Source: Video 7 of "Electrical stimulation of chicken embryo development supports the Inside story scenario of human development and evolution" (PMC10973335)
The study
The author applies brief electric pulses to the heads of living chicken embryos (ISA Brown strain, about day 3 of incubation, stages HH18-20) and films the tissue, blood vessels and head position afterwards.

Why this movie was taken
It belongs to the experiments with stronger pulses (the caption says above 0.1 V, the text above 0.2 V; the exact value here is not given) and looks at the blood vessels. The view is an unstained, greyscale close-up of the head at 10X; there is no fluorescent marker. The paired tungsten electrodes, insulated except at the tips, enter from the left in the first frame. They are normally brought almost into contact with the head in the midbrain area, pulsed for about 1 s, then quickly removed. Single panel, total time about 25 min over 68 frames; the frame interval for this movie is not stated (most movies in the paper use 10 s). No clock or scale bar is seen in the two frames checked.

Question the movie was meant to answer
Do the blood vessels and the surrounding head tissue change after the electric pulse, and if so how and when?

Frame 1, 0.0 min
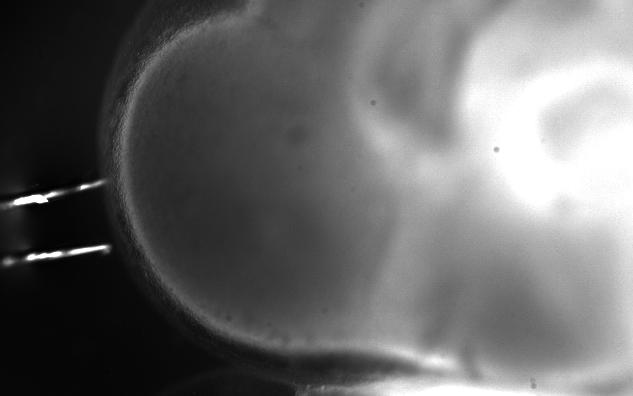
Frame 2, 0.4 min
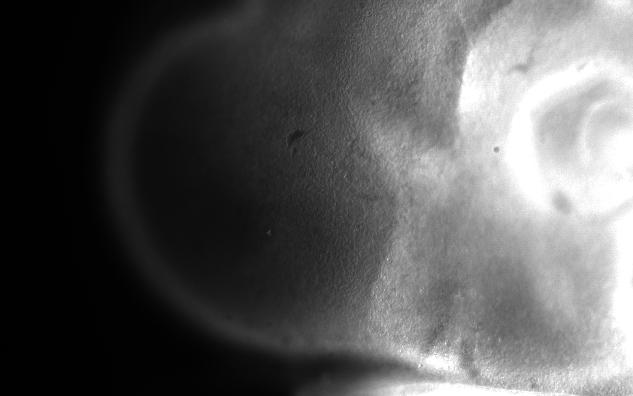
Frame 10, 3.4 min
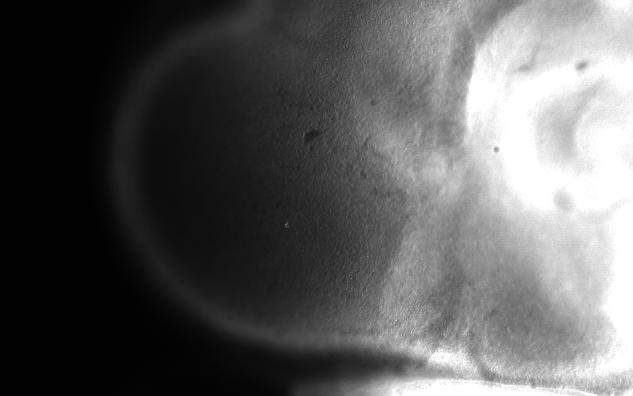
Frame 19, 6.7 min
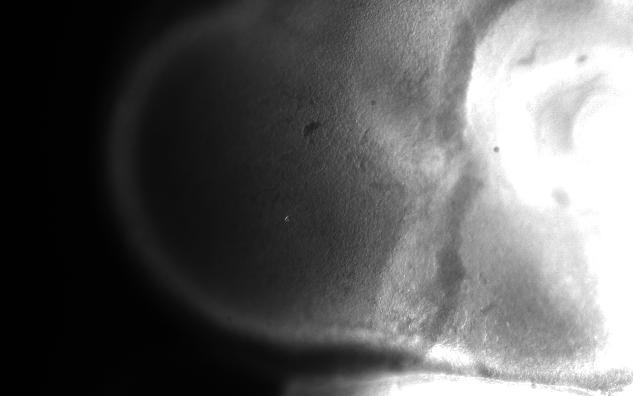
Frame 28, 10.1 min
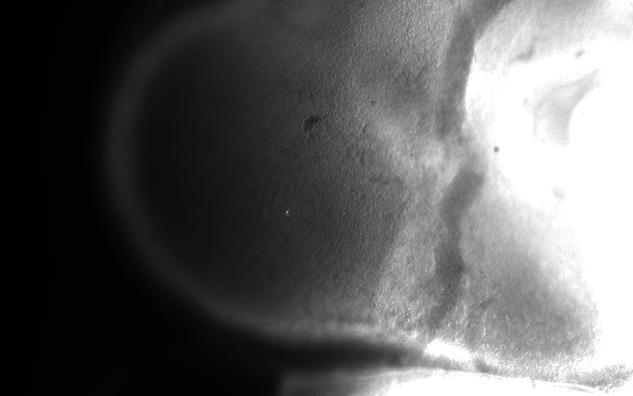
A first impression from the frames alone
The vein seems to fill in one direction, from the head margin toward the eye. Seen: the far and middle parts are already a dark patch at 0.4-2.6 min. A narrow dark line reaches toward the eye around 3.4-4.1 min, and the eye end becomes a sharp tube only at 5.6-7 min. Inference: the order of filling bears on the cause. If the margin end is the heart side, this is retrograde filling, meaning venous back-pressure or regurgitation, rather than the increased forward inflow in the author's reading. If the margin end is upstream, it is a forward wave. The notes record the filling but do not use its order. Caution: the early far patch could be a fold, and the eye end may simply lie deeper.

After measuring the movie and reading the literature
Head vein fills together, eye end finishes last
After the electric pulse, a large vein behind the chick embryo's eye darkens over several minutes; in this one movie its measurable stretch starts and half-darkens almost together, with the eye end finishing under a minute later, so backward filling from the heart is not supported.

The movie shows a large head vein between the midbrain and eye of one day-3 chick embryo after a strong electric pulse. The first reader saw the part near the head margin dark first and the eye end sharpen last, and asked whether the vein fills backward from the heart. The direct tests, red-cell tracking or dye, cannot be run here, and there is no focused pre-pulse frame.

The darkening is real. After motion correction, contrast rises along the vein while a parallel line off it barely changes. Contrast integrated across the vein also rises, so focus alone is unlikely, although focus drifts.

A travelling front along the main stretch is not supported. Thirteen of 13 row bins, from the eye end to the swelling, reach half of their rise at frames 15-18. Onset and half-rise show no slope (p=0.76 and 0.62), and simulated two-frame waves were detected every time. The continuation toward the hindbrain half-rises at frames 16-17 and is also visible at frame 2. What differs most is starting visibility: about a fifth of later contrast on the eye side, about half or more near the margin.

Several measurements go the other way. The eye end reaches 80% of its rise about two frames (0.8 min) after the swelling (p<0.001), and integrated contrast agrees (p=0.008); integrated half-rise leans the same way without significance. The extreme margin half-rises at frames 12-13, but that patch later fades on moving, folded-looking tissue. The whole-trace fit cannot exclude a lag of one to two frames. The reader's impression that the eye end finishes last is therefore right, by less than a minute; that it starts later is not.

Anatomy argues against backward filling. Two of two labelled videos in the same orientation place the hindbrain and jaw toward the top, and the paper's flow map draws return from the dorsal side past the eye to the cardinal vein. The margin is upstream by inference, so even a real margin-first front would be forward.

None of four other movies shows a clear front. Video 9 is ambiguous because its timing depends on the flank used, Video 8 is too noisy, and no such vein was seen in Videos 18 and 19.

The paper reports the dilation and ascribes it to a faster heart, without order in what was read. Recovery from pulse-induced constriction is known in mouse skin and rat veins and remains an untested alternative. As stated, the finding is mainly unequal starting visibility.

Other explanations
1) Retrograde filling by venous back-pressure or regurgitation: the margin would have to be the heart side. Against: 2 of 2 labelled videos in this orientation (8, 9) place hindbrain and jaw toward the top, and Video 8 marks the heart at the upper right; Supplementary Figure 8 draws venous return from the dorsal side past the eye to the cardinal vein. By matching (inferred; the vein in Video 7 is not labelled) the margin is upstream. About 0.04. 
2) Forward refilling front, margin first: for, early margin rows, the ordered 80% completion, and Video 9's two-sided trace; against, common onset and half-rise along the main stretch, a margin patch that rises and falls on moving tissue, and the left-flank trace in Video 9. About 0.20. 
3) Focus or head tilt alone, no added blood: for, vein-zone sharpness rises, frame 1 is at another focus, and the middle narrows from 21 to 16 px before widening to 19; against, integrated contrast rises and the eye end widens from 25 to 31 px. About 0.15 as sole cause of darkening (a separate question, so the probabilities do not sum to one); likely a contributor. 
4) Cause of the darkening: increased heart output (author) or release of pulse-induced constriction; not separable here. No heart rate is measured in this movie.

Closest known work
Nearest opened: PMC10973335 (source; passages): same movie, reports dilation and a venous flow map, not the order of filling. PMC3464392 (opened, passages): electroporation of mouse skin constricts arterioles ~70% and venules ~30%, venules back to baseline by 14 min; similar minutes-scale recovery, but adult skin, much stronger pulses, no filling direction. PMC5975571 (opened, passages): rat saphenous veins constrict under pulse trains and recover over 10-15 min; different tissue and stimulus. PMC10586597 (search abstract only, a check, not opened): day-3 chick blood moves about 50 min after heart arrest; not about pulses. What is left beyond these: a small, focus-confounded delay in completion at the eye end in one embryo.

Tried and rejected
First registration call failed on a software argument and was rerun. Single-flank contrast gave inconsistent half-times in far rows (frame 33 left, 15 right, rows 290-305), so a two-sided sloping baseline was used; rows 286-302 remain unreliable because the rise is small. My first sensitivity test added waves to traces that already had a lean and could not exclude 1-2 frames; it was redone on flat simulated traces. The 80% times with a window to frame 37 are unstable because of one outlier bin (35 frames; slope p=0.28 core, 0.22 integrated), so the frame-27 window is quoted. Row bootstraps ignore shared focus and background error and are narrower than the regression errors. Videos 8 and 9 timing changes with the flank chosen.

